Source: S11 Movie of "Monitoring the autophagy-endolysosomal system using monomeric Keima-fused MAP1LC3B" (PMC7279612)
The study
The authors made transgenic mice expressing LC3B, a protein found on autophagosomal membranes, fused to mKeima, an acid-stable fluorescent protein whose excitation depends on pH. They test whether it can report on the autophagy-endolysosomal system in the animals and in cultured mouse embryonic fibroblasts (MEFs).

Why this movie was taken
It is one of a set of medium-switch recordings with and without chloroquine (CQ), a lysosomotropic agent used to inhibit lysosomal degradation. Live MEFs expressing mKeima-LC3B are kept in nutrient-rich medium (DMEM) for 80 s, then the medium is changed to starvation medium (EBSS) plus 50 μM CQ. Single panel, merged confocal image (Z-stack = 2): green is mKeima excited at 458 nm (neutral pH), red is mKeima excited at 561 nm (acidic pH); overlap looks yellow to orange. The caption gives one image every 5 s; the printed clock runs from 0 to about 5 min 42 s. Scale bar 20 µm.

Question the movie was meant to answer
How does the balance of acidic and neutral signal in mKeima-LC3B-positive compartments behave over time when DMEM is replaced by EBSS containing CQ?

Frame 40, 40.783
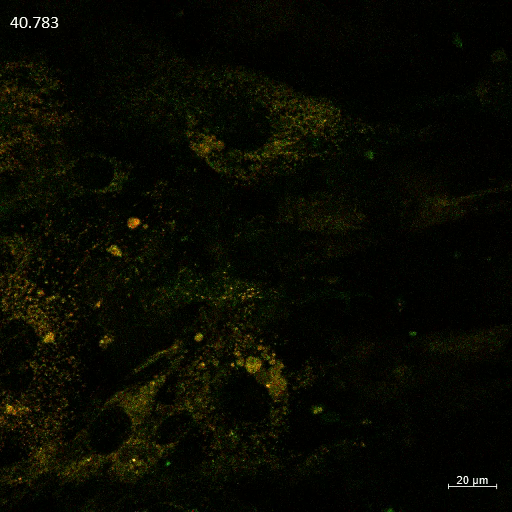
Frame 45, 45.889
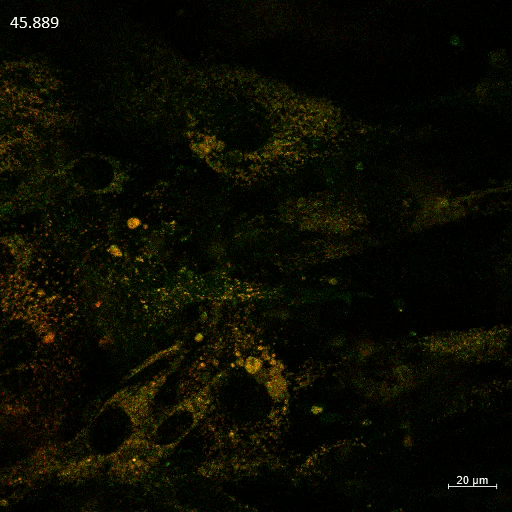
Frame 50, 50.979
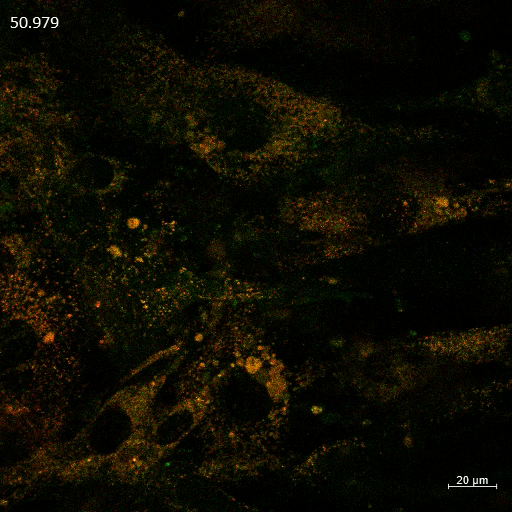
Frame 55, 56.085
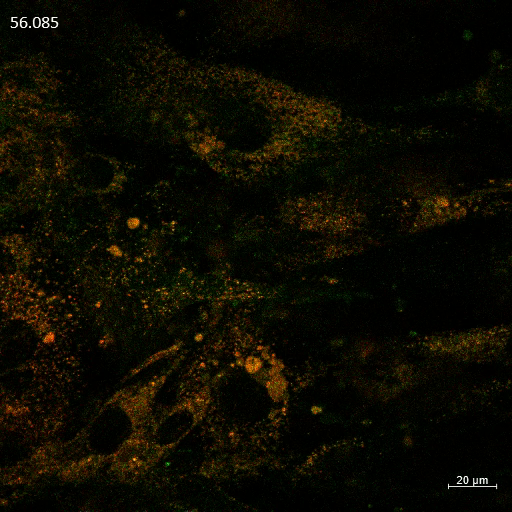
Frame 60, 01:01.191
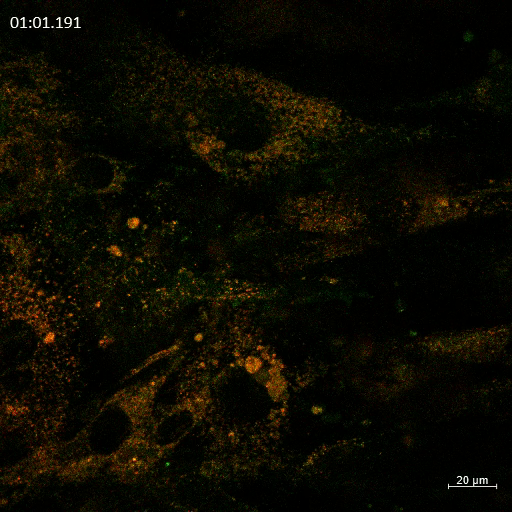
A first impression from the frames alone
Cells acidify within seconds of the apparent exchange although the new medium contains chloroquine. Frames: the left-edge cell leans acidic at 46 s, and the rest of the field follows by 51 to 56 s, including diffuse signal in the paired lower cells and not only puncta. Knowledge: chloroquine is a weak base that should raise vesicle pH, and starvation-driven V-ATPase assembly has been reported on a scale of up to an hour. Usual DMEM also holds more bicarbonate (about 44 mM) than usual EBSS (about 26 mM). Inference: the fast phase may be an ionic or bicarbonate/CO2 effect that lowers cytosolic and vesicle pH together, rather than nutrient signalling. If so, an early acidic mKeima rise would not report autophagic flux.

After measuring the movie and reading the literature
Starvation medium acidifies vesicles before chloroquine acts
In one recorded field, changing mouse fibroblasts from rich to chloroquine-containing starvation medium first makes the LC3 reporter read more acidic within about 10 to 15 seconds, before chloroquine reverses it; the authors already report and plot this, and its cause is untested.

What is missing comes first. The cause was not tested in the paper and cannot be tested on these files, and I measured only one movie with this switch; its repeat rests on the authors' figures (Figs 7, 8, 9B, 9F, S4, S5).

The first reader saw correctly. When rich medium is replaced by starvation medium containing chloroquine, the mKeima-LC3B signal first swings toward acid. Both channels dim at 35-40 s, marking the exchange; the red/green ratio then climbs to 1.11 of baseline at 46 s and 1.35 at 56-61 s, before falling to half. In 120 of 129 cell tiles it passes 1.20. The left cell leads by less than one sampling interval. Red rises to 1.38 while green hardly changes.

Five control movies limit the claim. Chloroquine in DMEM or EBSS gives no acid phase (0 of 110 and 0 of 106 tiles above 1.20). Exchange alone is not silent, contrary to the authors: 4 of 139 tiles pass 1.20 in DMEM, 38 of 152 in EBSS, and 49 of 63 when chloroquine-loaded cells go to EBSS plus chloroquine. These coincide with dimming; after brightness recovers, 108 of 128 tiles remain above 1.15 in this movie, against 7 of 137, 16 of 148 and 6 of 63. So the effect is more than handling, although part of its size may be.

It is not a new finding. The paper describes the transient, cites this movie and plots it in Fig 9B. It proposes V-ATPase activation and tells reviewers that the mechanism is unexplained.

The first reader's suspicion that a change in seconds need not be nutrient signalling or flux is reasonable: measured V-ATPase assembly takes 20-60 min. A joint cytosolic and vesicle fall from lower bicarbonate is only weakly supported. The diffuse signal follows chloroquine and nuclei are too dim to report cytosol. Chloroquine-loaded cells respond little to the same ionic step, but the sensor may be near its floor and a small residual (about 1.09) remains. Bicarbonate did not move lysosomal pH in another cell type; ammonium did.

Loss of glutamine-derived ammonium is an inferred alternative, about 40%. In the same cell type glutamine keeps lysosomes over half a pH unit more alkaline and its return changes LC3 puncta within a minute. Against it, the reversal here is faster than that, and DMEM+CQ to EBSS also reacidifies quickly (Fig 9F). Decisive: EBSS with glutamine or ammonium added back, against bicarbonate-matched EBSS, with a cytosolic pH sensor.

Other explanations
1. Bicarbonate/CO2 or ionic fall lowering cytosolic and vesicle pH together (first reader), about 20%. For: speed, whole field, haze rises like puncta, EBSS has 26.2 mM bicarbonate (about 44 mM in DMEM is general knowledge), and S16 keeps a small residual of about 1.09, which a cytosolic fall could give. Against: S16 makes the same ionic step and its larger rise fades with brightness; but its sensor may be at the alkaline floor (ratio 0.32), so this is weak. HEK cells: HEPES to bicarbonate left lysosomal pH unchanged and cytosolic pH fell about 0.2, whereas 5 mM NH4Cl raised lysosomal pH from 4.5 to 5.9. Fixed EBSS control does not test this.
2. Amino-acid-triggered V-ATPase activation (authors), about 20%. For: loss of most of the response under CQ (non-specific). Against: V1 recruitment and pH change measured at 20-60 min.
3. Handling or focus as the whole effect, about 5%. For: control transients of 9-19%, S2 16 of 152 and S16 19 of 63 tiles above 1.25, Fig 9D plots about 1.4 to 1.75 for EBSS to EBSS+CQ without a nutrient change. Against: only S11 has red far above baseline (1.38 against at most 1.12), and 108 of 128 tiles stay raised after brightness recovers. A part, perhaps a third, can still be handling.
4. CQ itself acidifies first, under 5%: absent in S10 and S13.
Other (osmolarity, temperature, serum removal, mixtures), about 10-15%.

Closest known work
Nearest for the observation: PMC7279612 (source, opened), same rise, plotted; nothing is left as new in the observation.
Nearest for the mechanism: PMC9819001, Xiong 2022 (opened): same cell type and an LC3 pH reporter; glutamine raises lysosomal pH through ammonium within 1 min to 90 s, and 1 h removal acidifies. Left over: only the untested idea that this explains the 10 s acid shift and its race with CQ.
PMC9385660, 2022 (opened): amino-acid starvation acidifies lysosomes by V-ATPase assembly, mTORC1 dependent, 20-60 min.
PMC10068769, 2023 (opened): bicarbonate does not shift lysosomal pH, NH4Cl does; HEK cells, no starvation.
PMC6053528 (review) and PMC7295967 (pHluorin-mKate2-LC3B mouse): not opened, openings only.

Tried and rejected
Diffuse signal as a cytosolic reading: rejected, haze follows CQ and nuclei are too dim. Nuclear readings in a check discarded, since I had not removed the sheet header offset and the circles missed the nuclei; repeated in a check, with the named regions. Left-to-right medium front: 2 s or less, unresolved. Bleaching, saturation, drift: too small. CQ-first acidification: absent in S10 and S13. Not tested: S4, S12, S14, S15 (five-movie limit), so no second DMEM to EBSS movie was measured; sensor floor in S16 not calibrated.

